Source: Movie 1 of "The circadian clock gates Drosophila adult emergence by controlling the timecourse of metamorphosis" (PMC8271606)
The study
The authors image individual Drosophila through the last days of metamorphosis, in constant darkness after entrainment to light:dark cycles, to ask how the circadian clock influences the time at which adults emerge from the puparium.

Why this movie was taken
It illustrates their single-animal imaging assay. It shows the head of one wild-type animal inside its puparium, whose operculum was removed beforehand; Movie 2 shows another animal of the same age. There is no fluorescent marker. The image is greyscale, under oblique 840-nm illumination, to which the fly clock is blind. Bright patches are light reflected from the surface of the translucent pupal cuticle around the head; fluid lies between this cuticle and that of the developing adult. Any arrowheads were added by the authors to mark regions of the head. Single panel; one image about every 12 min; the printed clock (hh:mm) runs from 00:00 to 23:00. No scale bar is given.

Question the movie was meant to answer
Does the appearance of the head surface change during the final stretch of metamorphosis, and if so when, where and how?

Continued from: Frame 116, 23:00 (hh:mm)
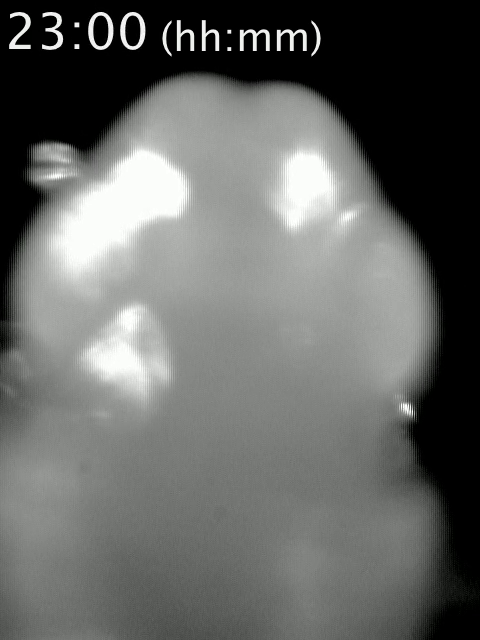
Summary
The animal is a pharate adult enclosed in pupal cuticle, with moulting fluid between that and its own cuticle. In insects generally this fluid is resorbed before ecdysis, under hormonal control; in flies, clocks in the brain and prothoracic gland time emergence (PMC5459987). None of those steps is directly visible here.

For about 6 h the head surface stayed smooth, while the body dimmed by a quarter and the face less; the fragment beside it did not, so the animal itself was changing. Soon after 06:12 the cuticle on one side began to reshape, clearly at the marked front-lateral site by 07:12-08:00; by 14:00 the reflection there had broken into fine spots, with mottling near the midline. The opposite side followed, first on its anterior swelling (from about 13:48-14:24) and after 15:36 front-laterally. Thinning fluid that lets the cuticle drape onto adult relief is the likeliest cause. Folds then rearranged and softened until about 21:48.

Between 22:00 and 22:24 the head front abruptly advanced by about 9% of head width, rounded and brightened, then held to 23:00. Muscle-driven haemolymph pressure, probably extending the ptilinum, could explain this. The fly is not seen to emerge, though the authors time its emergence to around 23 h.

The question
Yes: the head surface goes from smooth to finely textured. The change begins on the marked side soon after 06:12, matching the authors' onset of about 6 h, is pronounced there by 14:00, and covers both sides by 17:00. The 00:00 and 06:00 frames show the smooth state; 14:00 and 17:00 show the roughened one. A second change, at 22:12-22:24, advances, rounds and brightens the front and leaves it smoother at 23:00.

The movie answers when and where clearly for this animal, but how only partly. Fluid is not imaged, and tilt also reshapes reflections. Movie 2 repeats the sequence hours later, smooth, rough, then a sudden bright advance. Two animals without a clock comparison cannot show circadian control.

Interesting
First, the two sides changed hours apart. Fluid may be withdrawn unevenly, or the lower side may retain it. The lag is fairly certain, its cause unknown: in Movie 2 the same side of the view also leads, by about 3 h, so oblique lighting may favour detection there. Imaging with the light reversed, with a tracer in the fluid, would separate these.

Second, the front advanced within about 24 minutes and the whole animal brightened in the same step. Movie 2 shows the same step at 28:36-28:48, then an hour's plateau and a much larger bulge of the head front at 30:00, near emergence. Other work places ptilinum extension shortly before eclosion (PMC5489222). I am confident of the step, moderately of this reading; why the animal brightens is open, with fluid or air movement in the head as guesses. Faster side-view imaging through emergence, with ETH injection or ETH-cell silencing, would test it.

Third, texture was reversible: relief changed when the fly drew its head back by only 1-2% of head width at 13:12 and 13:36, and midline relief vanished at 18:48 with a smaller retraction and returned at 19:00. Small movements refold or relight a slack cuticle, so a single image could misstage an animal. I am moderately sure. Multi-angle imaging or optical coherence tomography could measure the gap directly, before and after blocking movement.

